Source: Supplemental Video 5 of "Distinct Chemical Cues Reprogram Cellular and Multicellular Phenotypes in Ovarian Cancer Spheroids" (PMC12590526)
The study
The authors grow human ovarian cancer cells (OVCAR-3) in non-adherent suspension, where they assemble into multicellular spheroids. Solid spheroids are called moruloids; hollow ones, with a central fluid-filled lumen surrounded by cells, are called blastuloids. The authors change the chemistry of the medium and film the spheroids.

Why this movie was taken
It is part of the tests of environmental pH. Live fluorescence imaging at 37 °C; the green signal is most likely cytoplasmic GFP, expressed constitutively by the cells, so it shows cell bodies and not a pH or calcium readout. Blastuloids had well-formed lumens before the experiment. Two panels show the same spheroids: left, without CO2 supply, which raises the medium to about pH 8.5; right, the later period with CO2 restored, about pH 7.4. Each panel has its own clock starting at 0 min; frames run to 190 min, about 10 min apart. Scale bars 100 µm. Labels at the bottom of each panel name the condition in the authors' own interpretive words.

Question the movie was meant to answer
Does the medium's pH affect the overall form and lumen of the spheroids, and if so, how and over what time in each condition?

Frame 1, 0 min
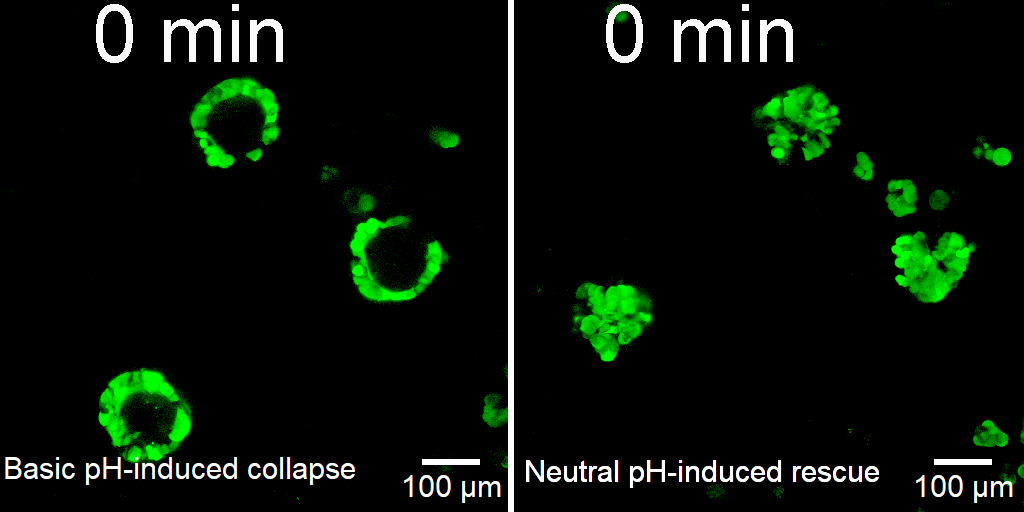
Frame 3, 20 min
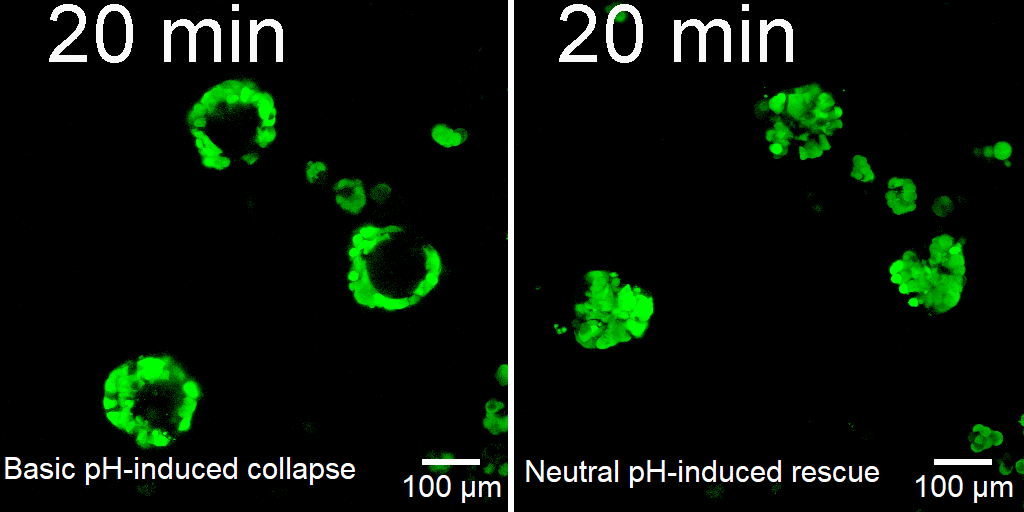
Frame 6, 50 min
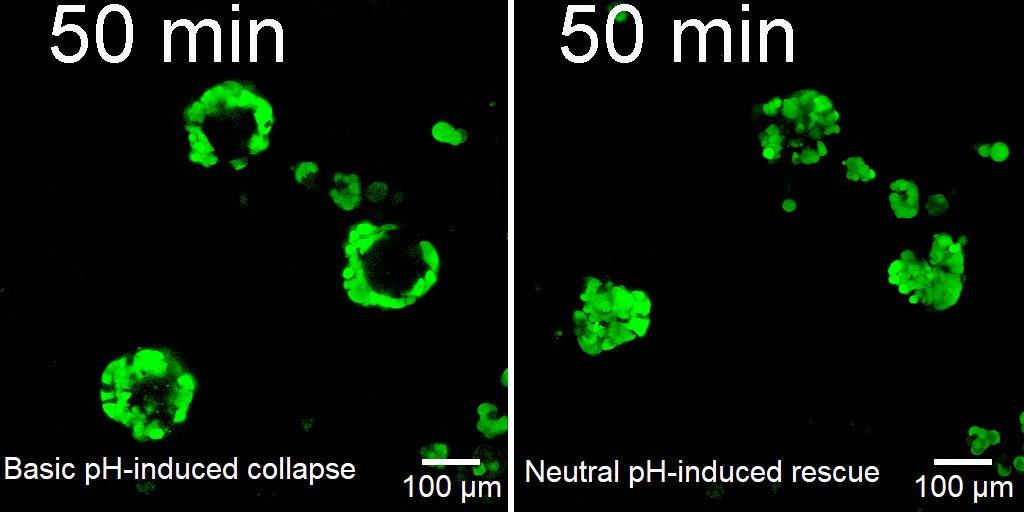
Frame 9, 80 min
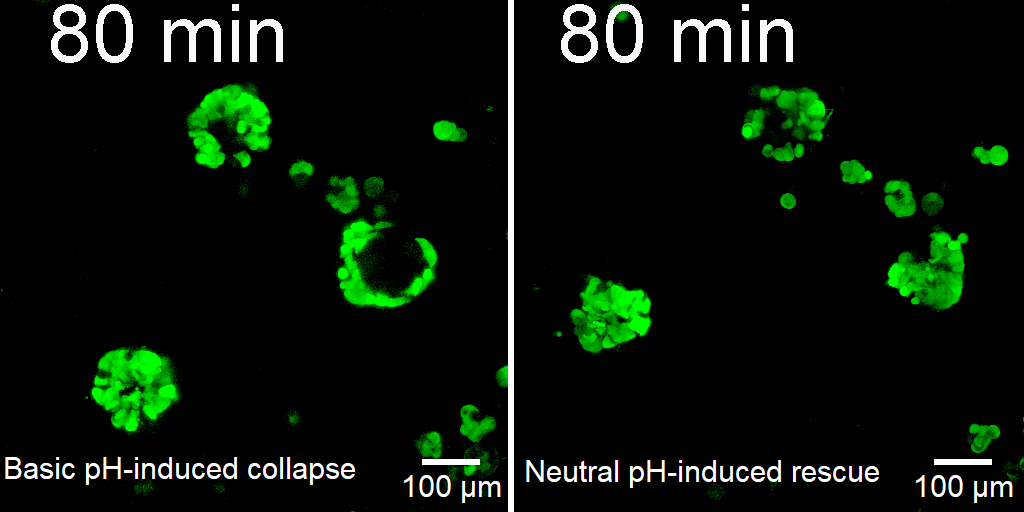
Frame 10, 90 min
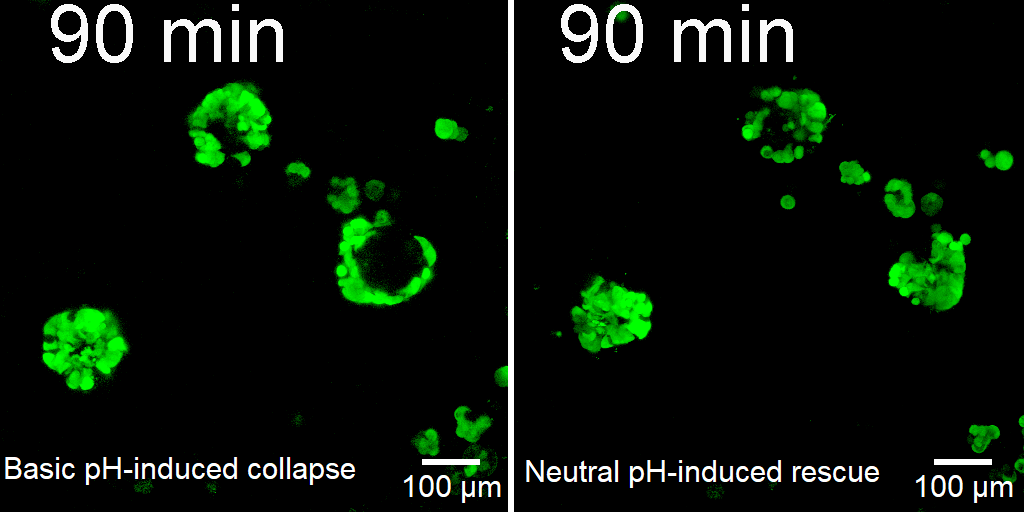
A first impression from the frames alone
The recovered lumen may form by closure of an open notch, not by inflation from within. Seen: the middle blastuloid has a gap in its wall in the alkaline panel and ends that panel heart-shaped with a cleft. It begins the restored panel as a lobed, heart- or cup-shaped cluster with a notch. A dark space later widens between the lobes and becomes rounded and rim-bounded from about 120 to 190 min. Inference: the old wall gap may collapse into an outward-opening fold, and on recovery the lobes may close over it, so the new lumen would start connected to the outside and seal afterwards. The notes treat this as fluid retention in a cleft; cup closure is a different route with different polarity consequences. One optical section cannot show whether the notch and cavity are the same space.

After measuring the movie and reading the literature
Reopening lumen starts enclosed, not as open notch
In one cancer-cell ball, the returning cavity can be traced in the imaged slice to a small enclosed dark pocket beneath a surface notch, and the two join only later, which does not fit a notch sealing over to make the cavity, although a single slice cannot show what happens above and below it.

The tests that would decide this, a z-stack and dye in the medium, cannot be run on this film. What follows concerns one spheroid of three, in one slice.

The proposal is that the middle spheroid regains its lumen as an open cup whose lips close. The shapes behind it are real: a gap in the GFP ring in 12 of 12 alkaline frames to 110 min, a heart-shaped collapse, and a rounded cavity under the notch after CO2 returns. The order of events does not fit. At the first restored frame the notch and a small dark pocket are already separate. At threshold 60/255 the pocket is enclosed in 13 of 13 frames to 120 min and joins the outside from 130 min. The dimmest route out has 0.94 of cell brightness at 0 min, 0.67 at 110 and at most 0.14 from 150. The notch mouth widens from 31-35 px to 50-55 px. Closure predicts the opposite on both counts.

Several measurements limit the alternative, expansion from an enclosed remnant. The pocket reaches only about a tenth of its final area while enclosed. The barrier dips to 0.45 at 70 min and re-tightens to 0.68 before expansion. A looser threshold opens the pocket at three of the 13 early frames. The mouth narrows again at 190 min. The other spheroids do not repeat the sequence: the top one recovers with clefts and a broken ring, and the lower one keeps an enclosed pocket in 12 of 12 late frames without expanding. So an enclosed start is seen once, and an enclosed pocket is not sufficient for recovery.

Whether GFP-dark gaps are holes is untested. The alkaline lumen keeps its size with the gap, dark arcs come and go in expanded Video 1 blastuloids, and E-cadherin-GFP walls look near-continuous. Dim or out-of-plane cells are the simpler reading, and the same doubt applies to the late joining.

The paper plots this recovery in Fig 5B and SI Fig 7B and argues for fluid influx from spontaneous cycles; in the passages read it discusses neither notch nor pocket. Earlier work found ZO-1, ezrin and occludin on outer and lumenal faces alike, so an apical stain alone would not discriminate.

I put an enclosed start at about 55%, a widening open cleft at 22%, drift or rotation at 15% and the proposed closure at 8%. The film argues against closure in the imaged plane; it does not establish how the lumen refills.

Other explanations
1. Notch closes over to make the lumen (the finding): about 8%. For: a notch exists; a bridge forms late in the alkaline phase (0.05-0.14 to 0.39-0.69) and the barrier tightens from 0.45 to 0.68 at 70-110 min; mouth 42.5 px at the end. Against: separate at 0-120 min, joined from 130; mouth widens overall to 180 min; the late cavity is not sealed in the slice. Needs closure out of plane.
2. An open cleft that widens as lobes spread, connected out of plane throughout, rather than a lumen: about 22%. For: about nine tenths of the widening comes after joining; in-plane channel; top spheroid recovers as a broken ring. Against: rounded cavity; enclosed start.
3. Rotation or focal drift brings a deeper section into view: about 15%. For: shape change at 0-10 min, fading septum and floor. Against: neighbouring lobes keep their identity from 20 to 190 min.
The late joining may itself be a dim stretched wall, an out-of-plane shift or a true breach; not separable.

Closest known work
Nearest: PMC12590526 (source, opened): same spheroid, lumen loss and regain plotted, fluid influx proposed. Left over as new is only a one-spheroid descriptive detail: an enclosed pocket precedes the joined cavity in the slice.
PMC8358442 (opened, passages): OVCAR3 blastuloids with a temporally dynamic lumen; ZO-1, ezrin and occludin on both outer and lumenal surfaces, so the proposed apical stain alone would not separate outer fold from lumen. No closure described in the passages read.
PMC8664257 (opened, passages): Hydra spheroids inflate osmotically, rupture, deflate and repeat; there a wall opening causes deflation; different organism and no pH change.
PMC8460836 and PMC3617173: search abstracts only, not opened. The search for cup closure in organoids returned nothing matching; that does not prove absence.

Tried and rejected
- Withdrawn: my earlier statement that the top spheroid recovers without a comparable notch. Zoomed, it has clefts at lower left and an open ring.
- Automatic darkest-point seed jumped to notch or edge pixels in five early frames; replaced by hand-tracked seed, threshold sweep and seed-free enclosed-pocket count.
- S1 ring-gap angles unstable because joined blastuloids broke the centre search; not used.
- Averaging frames for a faint wall found no clear wall; the haze profile does not prove a membrane.
- Row-wise notch widths move with the seed; reported as counter-evidence but not relied on.

